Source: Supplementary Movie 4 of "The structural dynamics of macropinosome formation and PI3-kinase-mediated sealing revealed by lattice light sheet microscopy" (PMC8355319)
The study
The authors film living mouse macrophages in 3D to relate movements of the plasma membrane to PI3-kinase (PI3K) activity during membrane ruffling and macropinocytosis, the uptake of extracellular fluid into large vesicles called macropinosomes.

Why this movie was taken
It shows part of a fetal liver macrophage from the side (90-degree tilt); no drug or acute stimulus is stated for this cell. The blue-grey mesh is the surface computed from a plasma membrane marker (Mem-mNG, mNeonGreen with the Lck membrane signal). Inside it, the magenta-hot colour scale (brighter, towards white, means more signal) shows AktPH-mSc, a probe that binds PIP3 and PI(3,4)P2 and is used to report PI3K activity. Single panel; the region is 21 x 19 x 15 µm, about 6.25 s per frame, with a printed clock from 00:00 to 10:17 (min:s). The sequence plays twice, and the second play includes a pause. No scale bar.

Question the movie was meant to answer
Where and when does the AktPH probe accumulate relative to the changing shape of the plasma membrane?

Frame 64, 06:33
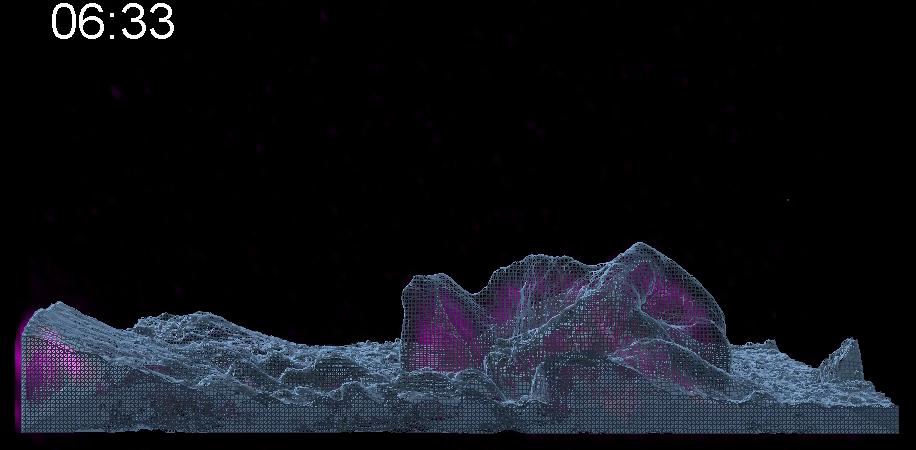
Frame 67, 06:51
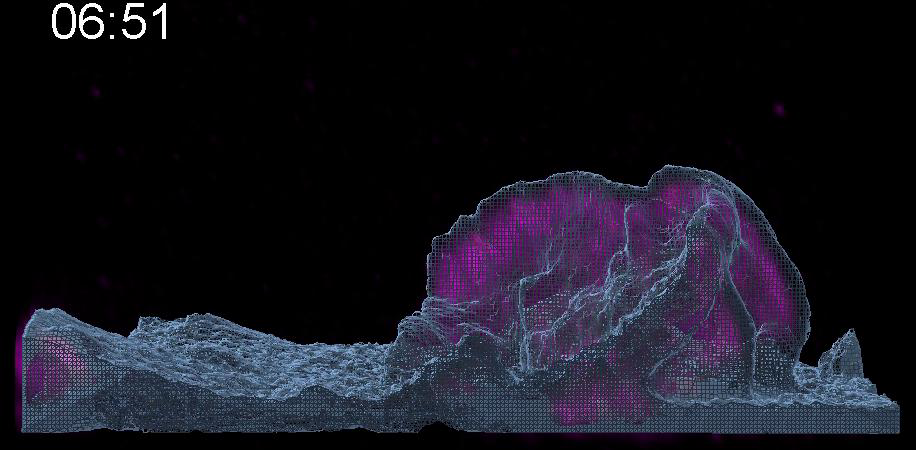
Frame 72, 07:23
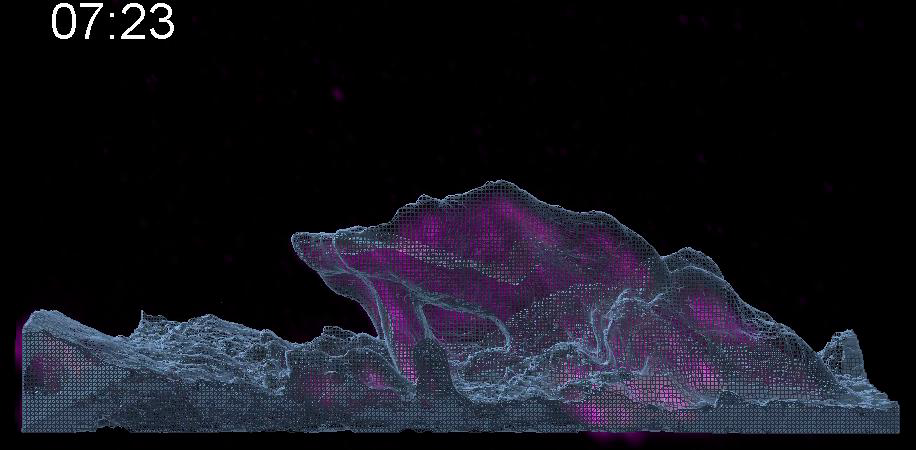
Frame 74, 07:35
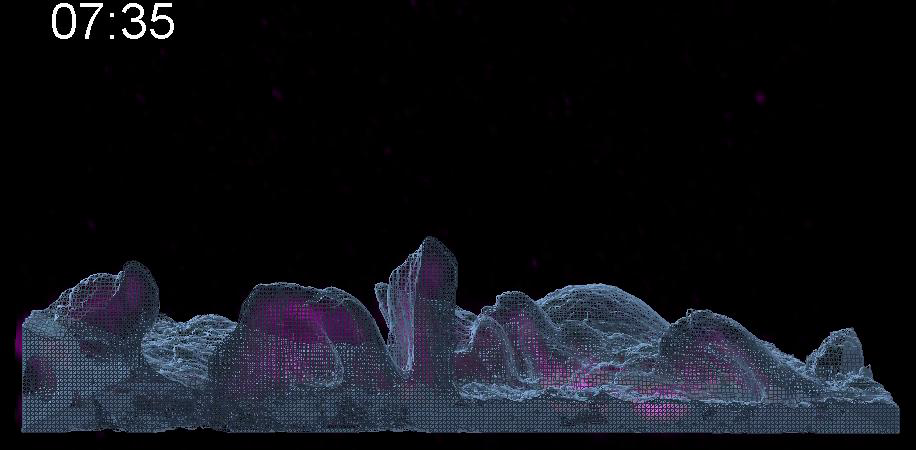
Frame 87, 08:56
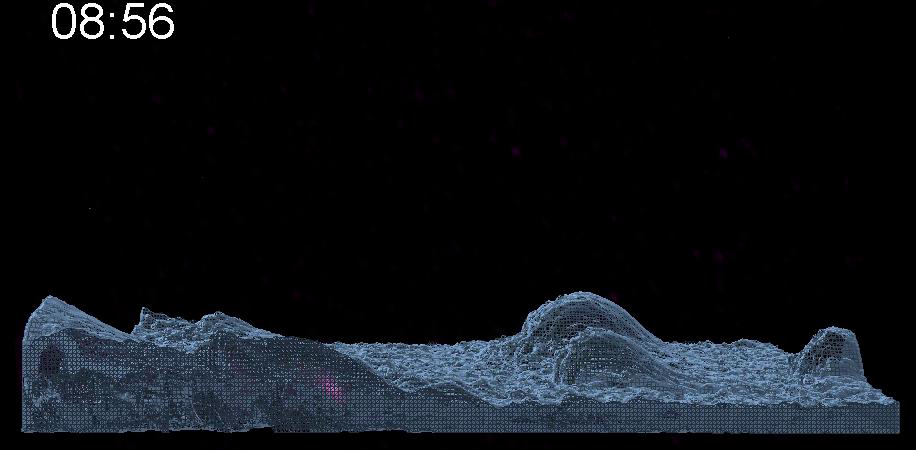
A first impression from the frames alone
Third ruffling zone travels across the cell back toward the cut edge. Seen: the large wall near the margin (06:45-06:58) curls inward as an overhanging shelf (07:16-07:23), gives way to separate lobes nearer the cut edge (07:35), and these become horns (07:54) and then a tower still closer to it (08:12). The site of maximal protrusion moves roughly 9 µm in about 80 s, while the area left behind becomes flat and probe-poor. In the second wave, prominence shifts the opposite way, from the cut edge (03:00) to the margin (04:03), although margin folds already existed then. Inference: this could be a laterally propagating actin-PI3K wave whose direction reverses, rather than independent ruffles.

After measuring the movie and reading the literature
A ruffling patch shifts across one macrophage
In one macrophage, a patch of membrane ruffles shifts about 10 micrometres in a minute and a half, opposite to a looser shift earlier, but new ruffles rise at several spots as the old sheet collapses, so a single travelling wave is not shown.

Macrophages raise thin sheets, or ruffles, to take up fluid. The question was whether ruffling crosses this cell as a wave that can turn round. The tests that would decide this, an actin reporter and tracking in the uncropped 3D data, could not be run, so cause is untested.

Seen, in one cell: between 06:45 and 08:12 the highest point moves 9.8 µm in 87 s toward the left crop edge, and onset, peak and collapse run the same way at 0.16-0.19 µm/s. AktPH goes with it and the surface left behind becomes smooth. An earlier episode runs the other way at 0.4-0.5 µm/s for onset and peak, but its collapse has no direction, and a right-hand focus was active before the left cluster spread. That is one shift each way, with three other bursts untested.

Movie 3 shows the same cell from above. New lobes begin as separate AktPH pieces beside the near crop face while the canopy still stands; the canopy then collapses. Onset is out of order for a smooth front: membrane 2-3 µm from the left edge rises at frame 74, but the strip at 4-5 µm only at frames 77-78. The tower exaggerates travel by leaning: its tip moves 4.6 µm while its base edge moves 1.3 µm.

Some measurements favour a wave. The shelf edge advances smoothly before the collapse, one near-face ridge drifts the same way at about 0.07 µm/s, and the lobes rise close to the canopy's foot. Canopy and lobes also overlap in x and partly in apparent depth, and the depth conversion ignores height. Activity beyond the crop face is unseen.

The best reading is a patch that relocates by new ruffles rising beside collapsing ones. A hidden spreading signal remains possible; AktPH fills the ruffles, so no separate PI3K front can be resolved.

The paper does not describe this shift. Fig. 2 covers only the earlier episode. It does report ruffle patches that migrate and change direction in LPS-treated cells, similar in appearance to constitutive macropinocytosis, and Movie 13 shows one. Three untreated cells show no clear case in sampled frames. Travelling and reversing dorsal ruffles are known in fibroblasts, at 0.21 µm/s laterally, and are linked to PI3K. What is new is a measured case in one untreated macrophage; the single reversing wave is not shown.

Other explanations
1. Laterally propagating actin-PI3K wave with reversing direction (about 20%). For: graded onset, peak and collapse near 0.19 µm/s, quiet surface behind, smooth shelf advance, opposite directions in 2 episodes; fibroblast dorsal ruffles travel at 0.21 µm/s. Against: out-of-order onset, separate components, no directional collapse in episode 2, a right-hand focus before that episode spreads. Direction was measured in 2 of 5 bursts only. Untested: no actin probe.
2. Independent ruffles in chance order (about 15%). For: one event each way, several foci, no clear case in 3 untreated cells. Against: close spacing and timing of collapse and new growth. No chance model was run.
3. Projection and cropping as the whole explanation (unlikely; they inflate distance and speed). For: the tower leans and the cluster meets the crop face. Against: the top view also shows activity moving right to left.
4. Drift or bleaching: rejected. The vesicle dome is stationary, probe-rich ruffling returns in the last frames, and Methods give bleaching under 5%.

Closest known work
Nearest: PMC8355319 (opened), the source: migrating, direction-changing ruffle patches in an LPS-treated cell of the same type. Left as new: measured distance, speeds and two opposite shifts in one untreated cell.
PMC4289068 (opened by passages): fibroblast dorsal ruffles as active-medium waves, lateral travel 0.21 µm/s, spirals, reversal at nucleus and cell edges; differs in cell type and coherent wavefronts.
PMC5481797 (opened by passages): bistable front model; one front reverses 5-10 µm from the cell edge, whereas here separate episodes differ.
PMC5902610 (opened by passages): RAB35-p85/PI3K drives recurrent travelling dorsal ruffles in fibroblasts, with RAB35 overexpressed.
PMC6705860 (opened by passages): microglia dorsal waves, about 2.5 µm/min from front to core; slower, one-way.
PMC2851664 (abstract only): Dictyostelium substrate-side actin waves that change direction.

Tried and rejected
Drift and repeated frames as causes: rejected; the frame-difference check found frame 180 identical to frame 70, the second playback, so it can detect repeats. Movie 3 AktPH centroids as a speed measure: rejected because bright basal vesicles weight them. Collapse order in episode 2 gave no direction. Movie 9 as an untreated comparison: the patch stays in one region. Movie 1 as a wider view of this event: a different recording. Not done: threshold sweep, chance model, measurements on the comparison movies.

